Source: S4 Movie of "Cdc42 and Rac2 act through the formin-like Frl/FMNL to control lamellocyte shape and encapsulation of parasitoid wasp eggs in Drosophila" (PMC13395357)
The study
Lamellocytes are very large, flat blood cells of Drosophila larvae that form after parasitoid wasp infection and wrap the wasp egg. The authors study their shape, stiffness and actin cytoskeleton, and test which actin regulators matter, using live imaging, atomic force microscopy and RNAi.

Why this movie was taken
It is part of the basic description of lamellocytes on an adhesive surface, with no knockdown or drug mentioned. The cell was isolated from a hop[Tum-l] mutant larva (overactive JAK/STAT, makes many lamellocytes without infection) and plated on Concanavalin A. It expresses Lifeact-GFP under Tep4-Gal4; grey-white shows F-actin. Single panel, a 3D Imaris reconstruction. The printed clock runs from 0:00:00 to 5:09:47, probably h:mm:ss. The magnification changes: the printed scale bar reads 20 µm in the first frame and 10 µm in the last, so apparent size on screen is not a direct measure of cell size. The paper does not identify the smaller neighbouring cells or the straight white lines in the background.

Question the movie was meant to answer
How is F-actin arranged in a lamellocyte on an adhesive surface, and does the arrangement or the cell's outline change over time?

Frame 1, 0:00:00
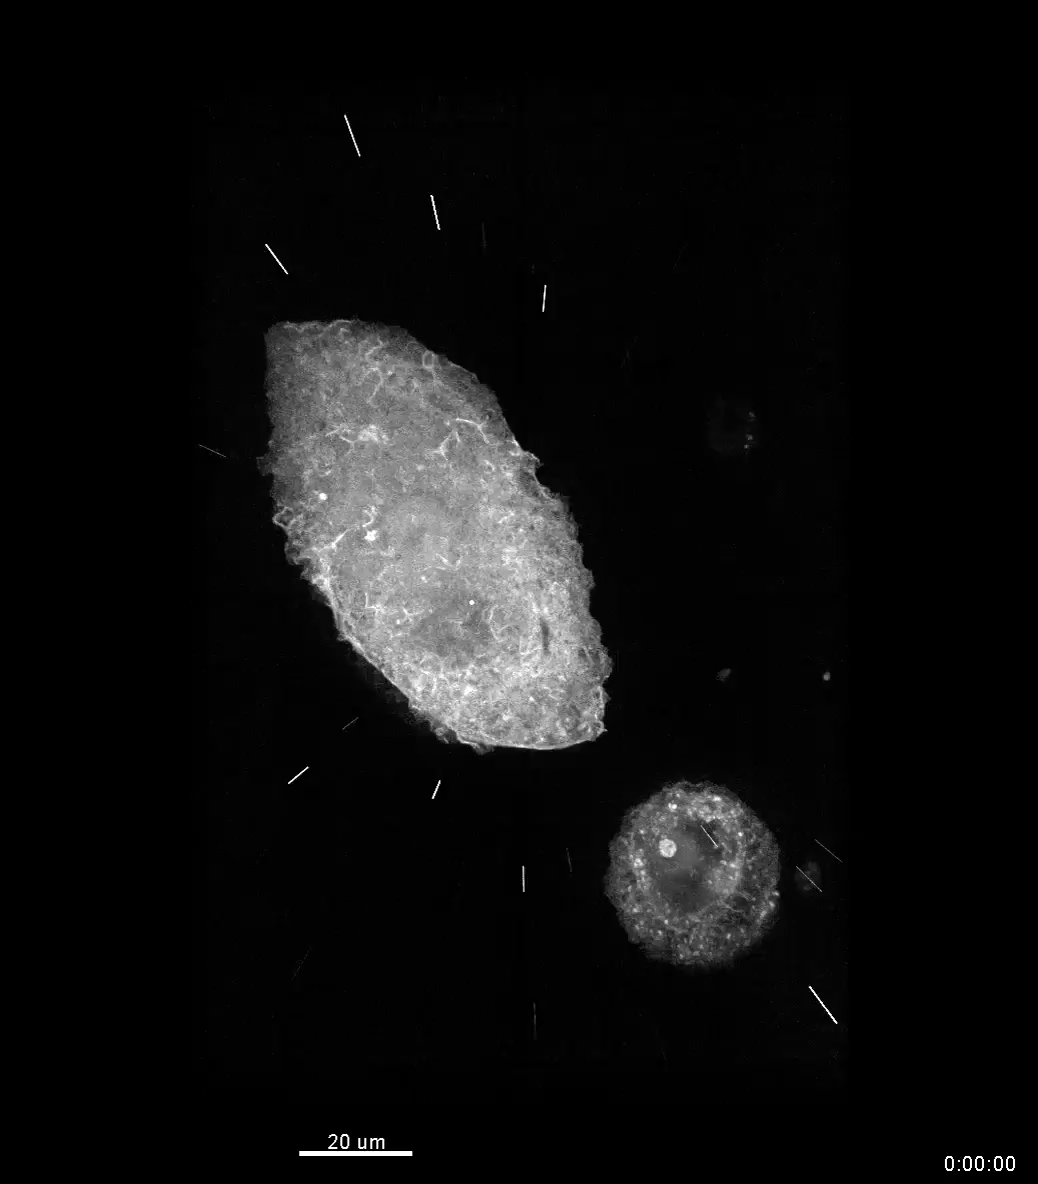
The lamellocyte is attached to Concanavalin A, which binds sugars on its surface glycoproteins and gives it something to spread on, roughly as a wasp egg would. In infected larvae, lamellocytes flatten over the egg and help seal it in a capsule. This one needed no wasp, because hop[Tum-l] keeps JAK/STAT signalling on and drives blood cells toward this fate. Lifeact-GFP binds F-actin, so the movie can test whether the network and cell outline are fixed or keep remodelling over about five hours.

At the start the cell is already spread into a spindle-like sheet, roughly 95 by 49 µm by the scale bar. F-actin fills it as a fine, dense meshwork, with brighter short, branching strands and a few foci, rather than long parallel stress fibres. The strands may be bundles or small surface folds; a projected view cannot separate them. Much of the margin is scalloped, suggesting small ruffles, while one end and part of a flank have a smooth, actin-rich rim, perhaps a cable under tension or a folded edge. A dimmer central patch probably marks the nucleus.

The unidentified round neighbour, about 30 µm wide, instead carries many actin-rich puncta around a dim centre, so the lamellocyte's continuous meshwork is not simply how every cell here looks.

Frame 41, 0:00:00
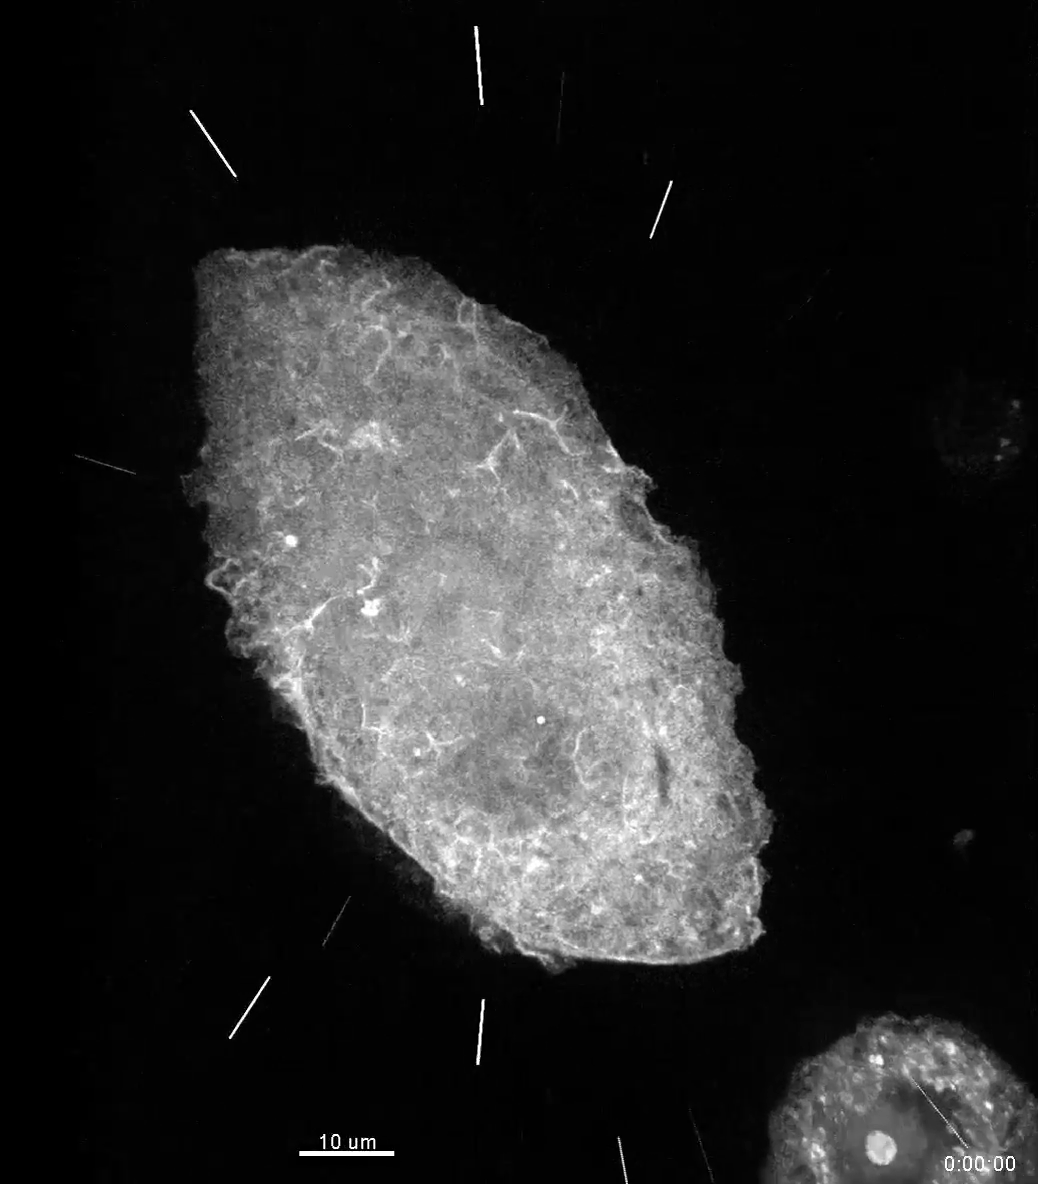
The lamellocyte has not changed, because the clock still reads 0:00:00 and only the magnification has increased. Its length is still about 95 µm by the scale bar, so it has not spread or grown, and nothing here yet speaks to remodelling.

The closer view does sharpen the actin layout. F-actin forms a nearly continuous fine mesh, which would let a thin sheet bear load in many directions, with branching strands scattered over it. Most strands are only a few micrometres long, although some reach about 8 µm and one near the scalloped flank forms a nearly continuous path of about 13 µm. No long fibres cross the cell. The end farther from the round neighbour is dimmer and smoother, probably because the sheet is thinner there. A slit about 6 µm long beside the presumed nucleus lacks actin and could be a crease or a gap in the mesh.

Along the flank, a faint fringe lies outside the bright rim, so in that stretch the rim probably sits slightly inside the true edge, as a bundle or fold would.

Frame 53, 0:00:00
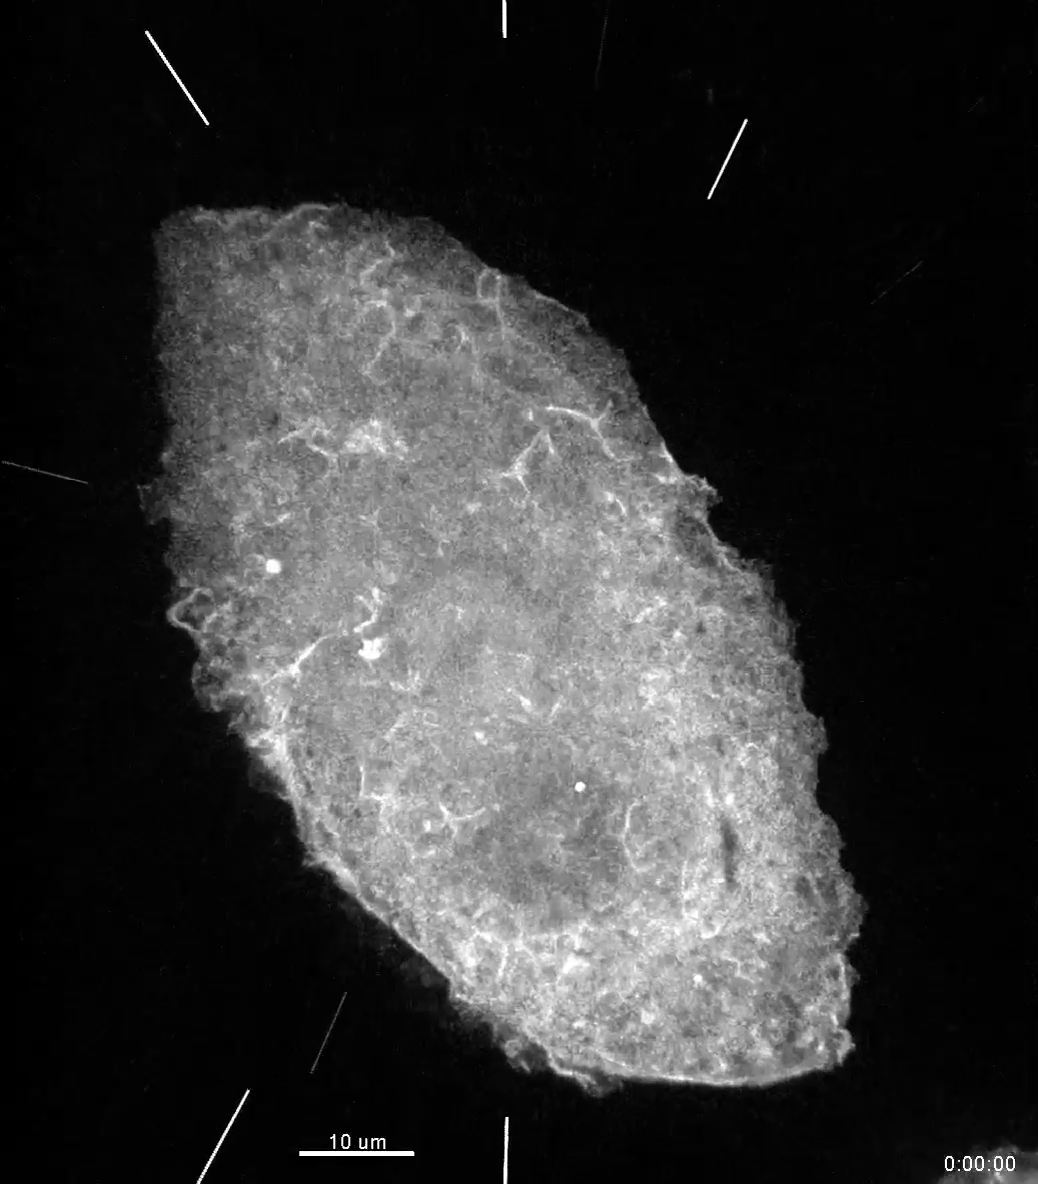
The lamellocyte has not changed: the clock still reads 0:00:00, and its strands, foci, slit and scalloped margin keep the same relative positions as the view enlarges. The cell is still about 95 µm long by the scale bar, so this remains the baseline and says nothing yet about how fast F-actin turns over.

The closer view does show which structures could reveal remodelling later. The branching strands join at angles into small Y shapes and partial loops within the mesh. Branched bundles or creases in a thin cortex could both look like this; strands that persist and move together would suggest a stable, connected network, while strands that appear and vanish would suggest active assembly or transient folding.

The dim patch is roughly 14 µm across, which may be more than the nucleus alone, so it could include a perinuclear zone with little F-actin. No nuclear marker is available to settle this.

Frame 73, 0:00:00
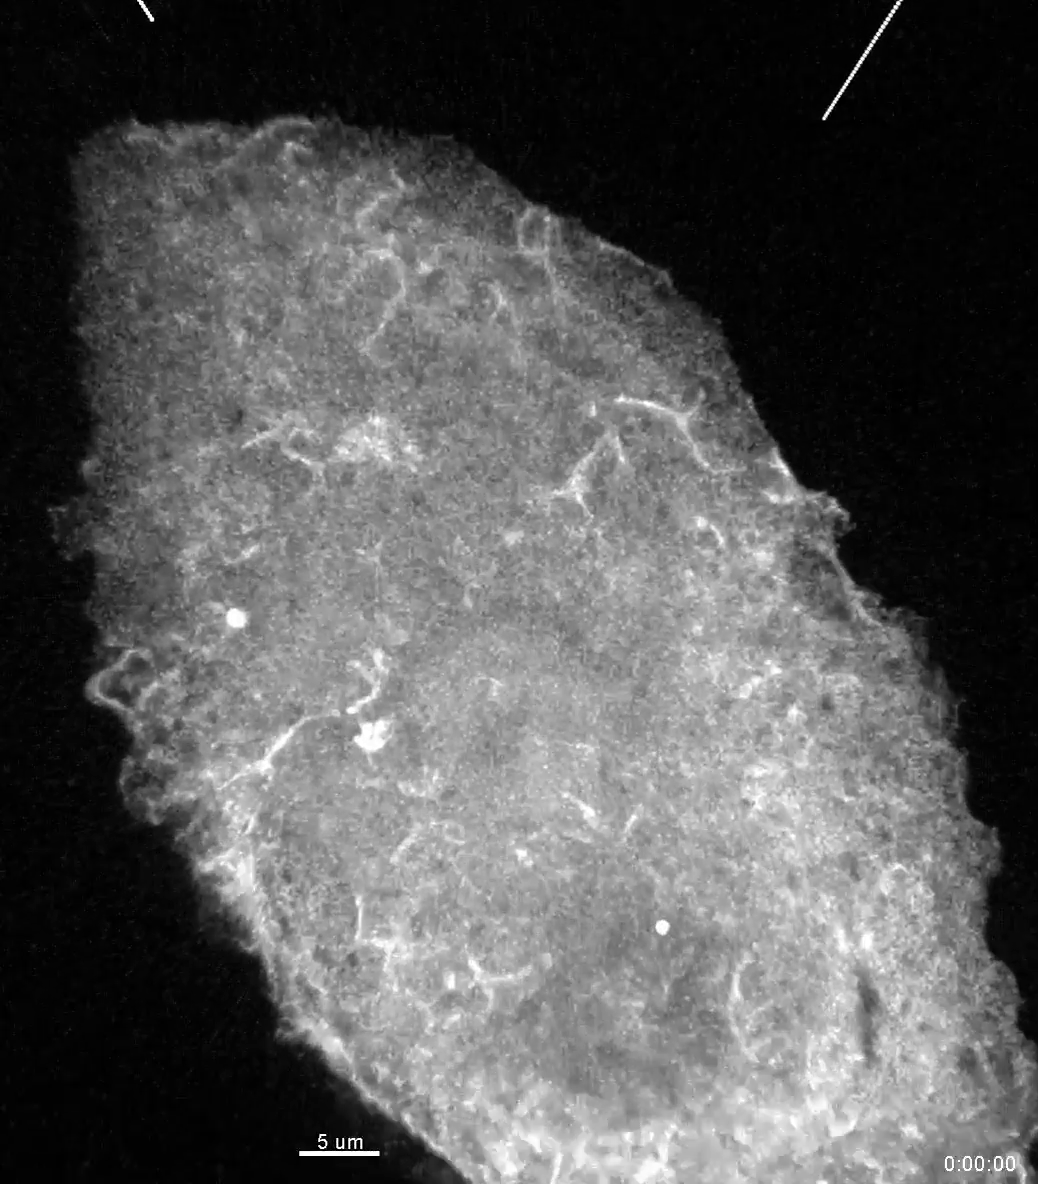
The lamellocyte still has not changed. The clock remains at 0:00:00, and two compact foci stay about 33 µm apart by the scale bar at both magnifications, so this is the same baseline seen closer and it still gives no rate of actin turnover.

The closer view shows that F-actin continues across the dim patch as a weaker mesh with a few faint strands. A thin cortex passing over or under the nucleus would look like this, so the patch is probably not a hole in the network. Along one flank, an actin-rich loop about 4 µm across sits at the scalloped margin, as a small ruffle or folded edge would. The 13 µm strand near that flank may link the interior mesh to the actin-rich rim, though a crease remains possible.

On the opposite flank, the mesh is weaker in a small oval just inside a notch in the margin. It could be a vacuole displacing the mesh, or simply a thin spot; its persistence should help to tell.

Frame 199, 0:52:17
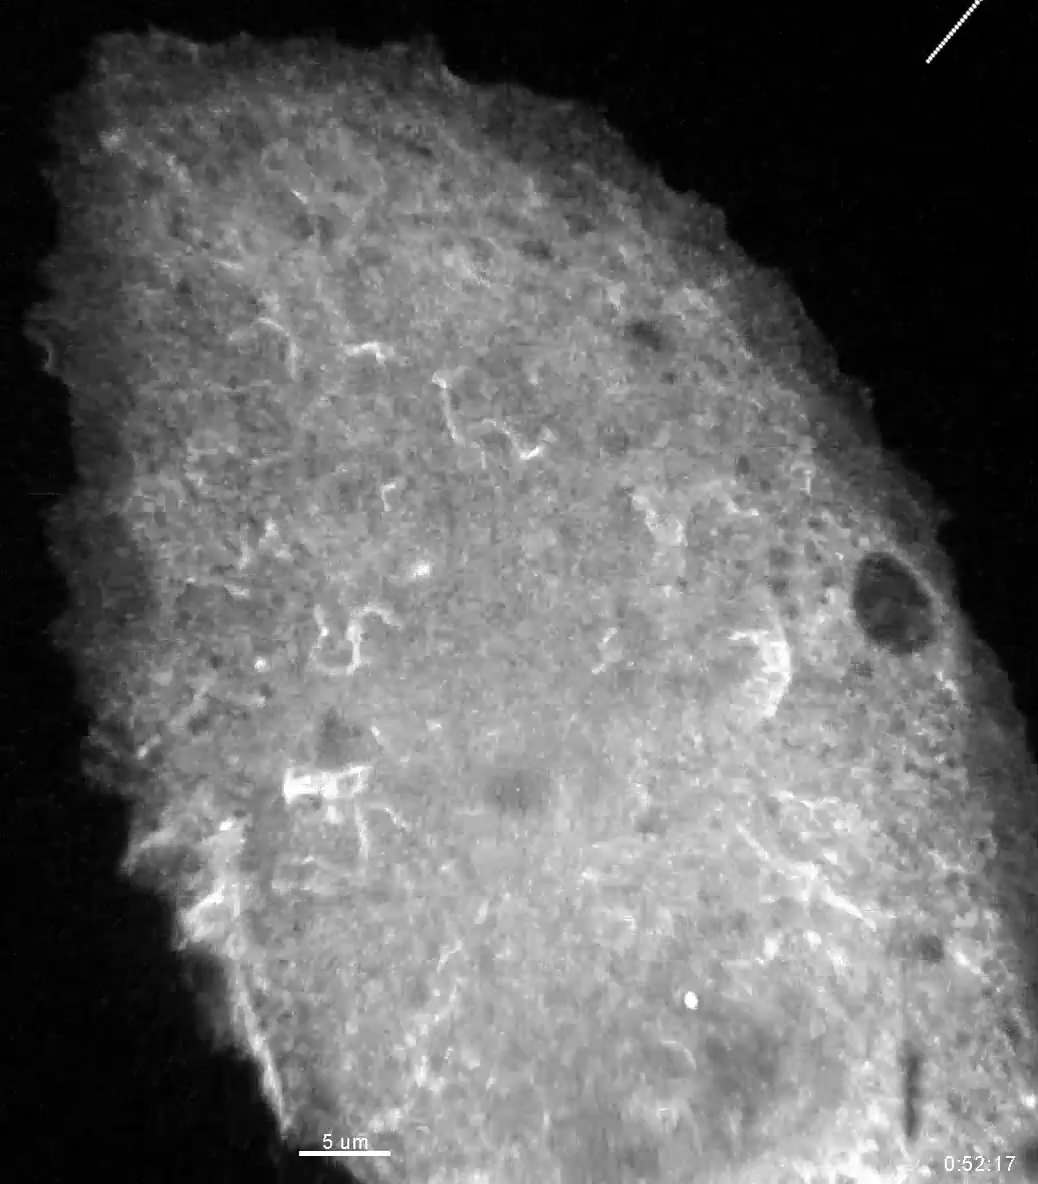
The lamellocyte rebuilds its F-actin strands within minutes while keeping its overall shape, so its steady outline covers a dynamic cortex. The 13 µm strand near the ruffled flank is still there at about 8 minutes, reduced to fragments by 17 minutes and gone by about 26 minutes, so it was not a lasting link to the edge. By 52 minutes nearly every branched strand has been replaced by others in new places, while the fine mesh persists. Assembly and disassembly of bundles, or brief cortical folding, would both do this. It argues against a fixed strand framework.

Along that flank, actin-rich folds stay in place but keep changing shape, probably as ruffling. On the opposite flank, the margin fills in its notch and advances about 1.5 µm past the actin-poor oval by about half an hour, as a dim fringe that is probably thin lamella. The compact focus near the presumed nucleus remains about 61 µm from the far tip, so this is local advance and not spreading of the whole cell.

The oval, faint at time zero, becomes darker and sharper over the first 25 minutes and gains a partial actin rim, at about 4 by 5.5 µm. That favours a vacuole displacing the mesh over a local gap, without proving it. The older slit also survives. From about 0:50 an actin-rich patch starts to build beside the slit's end nearest the round neighbour.

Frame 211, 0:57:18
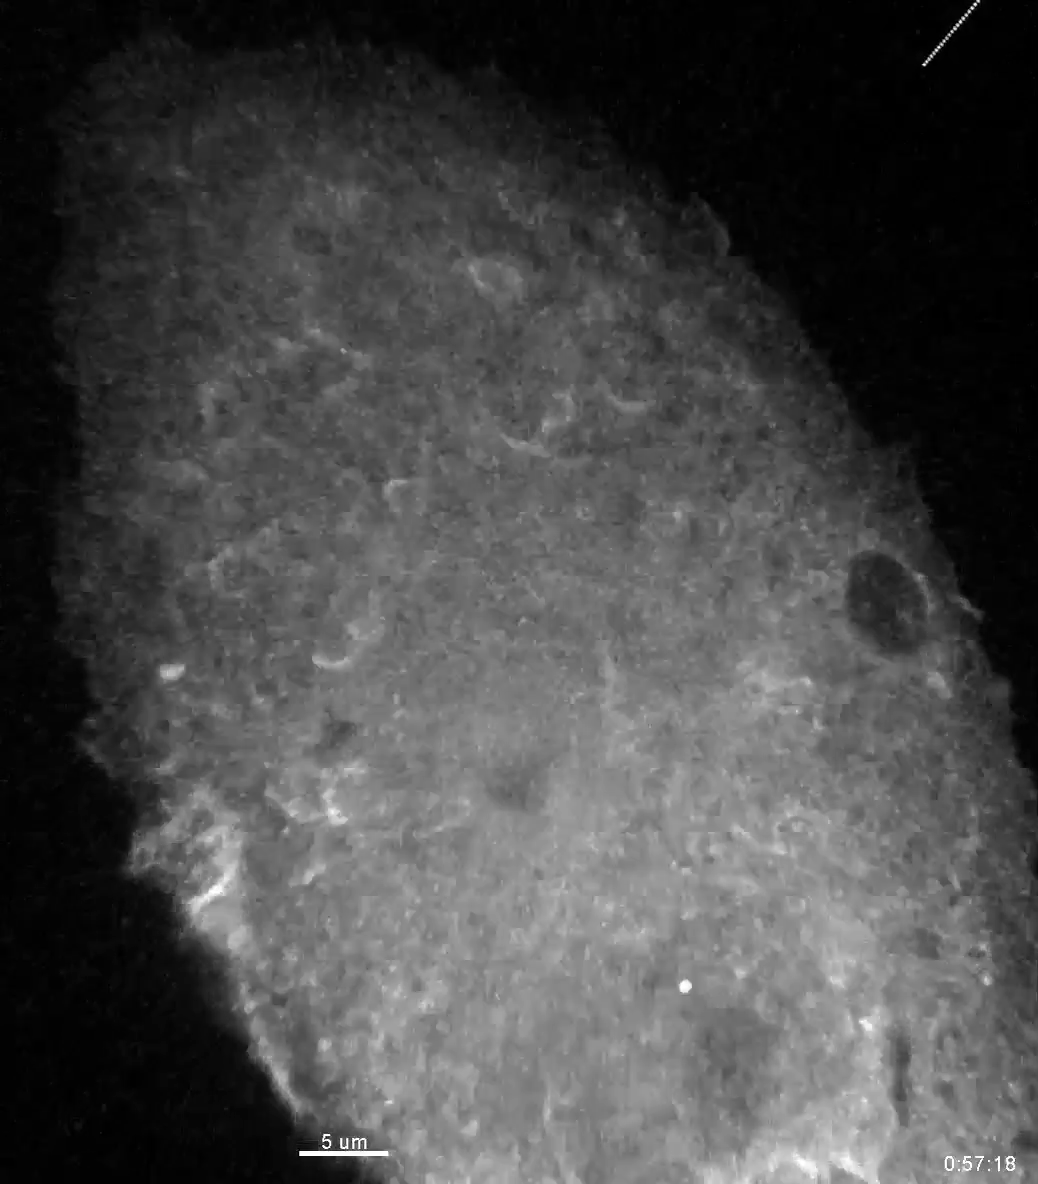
The lamellocyte now gathers F-actin beside the slit, where the patch that began to build a few minutes earlier sharpens into an arch near the slit's end closest to the round neighbour. Folded hooks and a small loop pass through it on the way, as an actin-rich ruffle curling upward would produce; only part of the structure is in view.

Elsewhere the F-actin strands remodel on their own schedules while the outline holds. The wavy strand in the mid-sheet, about 9 µm along its path, bends and re-branches roughly in place. The crescent-shaped strand inward of the actin-poor oval fades over about three minutes. A line nearer the far tip becomes a loop about 3 µm across. Reshaping in place fits local assembly and disassembly, or shallow cortical folds that rise and relax; it does not look like strands being carried across the cell.

The flank ruffle changes from jagged folds to a looped edge without advancing, so it is probably active protrusion with no net spreading. The oval, slit and compact focus persist. The sudden late dimming, strongest toward the far tip, blurs strands and fringe alike and could be a focus or rendering change, so I would not read it as actin loss.

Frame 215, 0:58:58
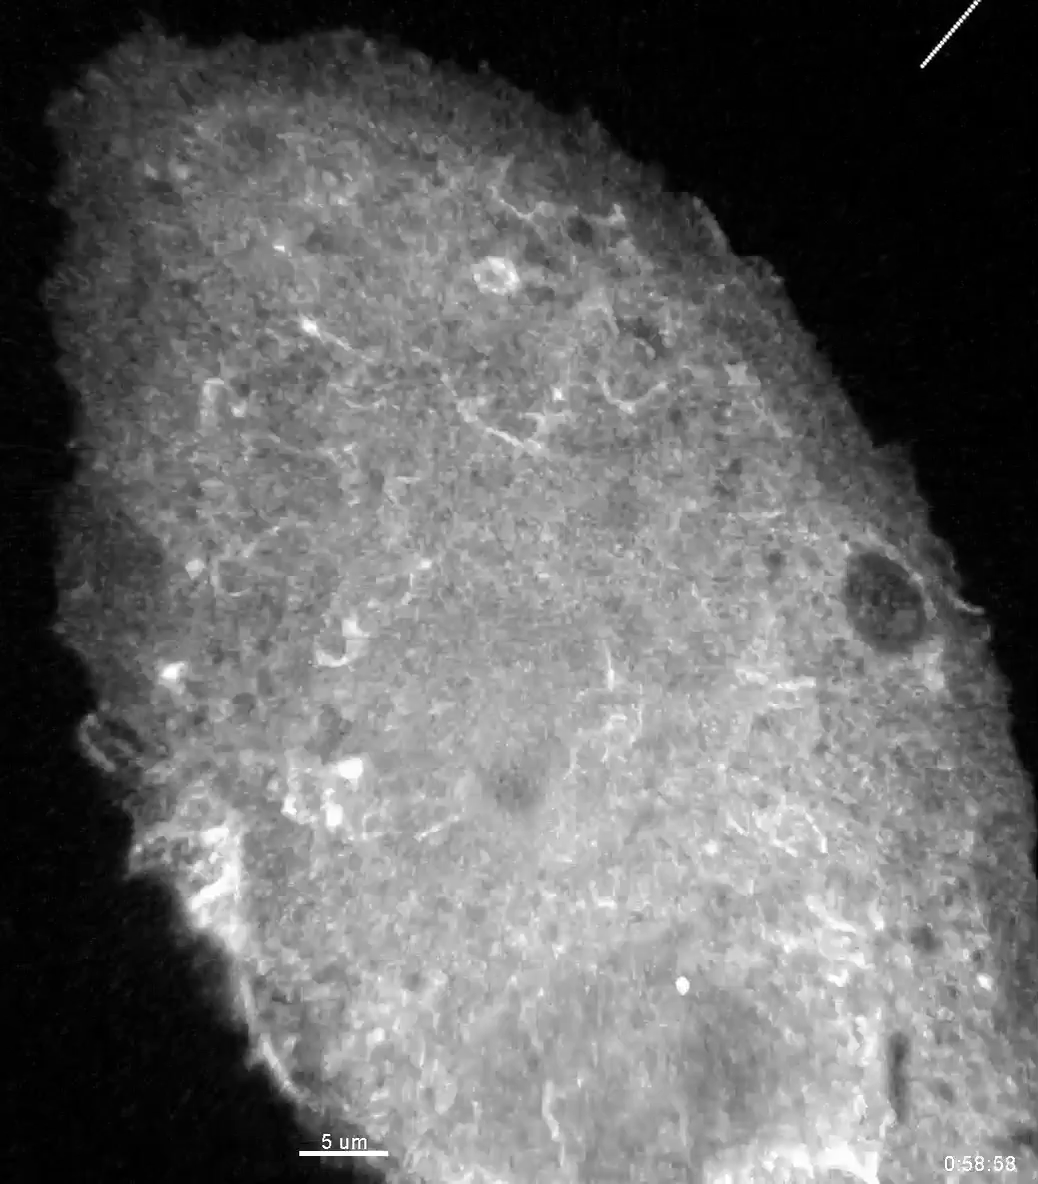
The lamellocyte has not lost F-actin: Lifeact-GFP signal and fine detail return together across the whole sheet in one imaging step. The image just before is a repeat of the dimmed one, so the 50 seconds without change carry no biological information. Such a uniform recovery is better explained by focus or rendering than by polymerisation, so the apparent brightening is not evidence of assembly.

The arch beside the slit is now clear, an actin-rich band about 9 µm wide that encloses a dimmer area and runs out of view. Its curved outline suggests a large ruffle standing on the upper surface, although a projected view cannot show height. In mid-sheet, the wavy strand again shows a path of about 9 µm. The loop nearer the far tip remains as a ring about 3 µm across, possibly a small circular ruffle or actin around a vesicle.

Just beyond the flank ruffle, the jagged margin now carries a hollow, actin-edged loop about 3.5 µm long. It could be a newly curled ruffle, although blur could have concealed it earlier. The outline, oval, slit and compact focus hold their places, so there is no measurable spreading or retraction.

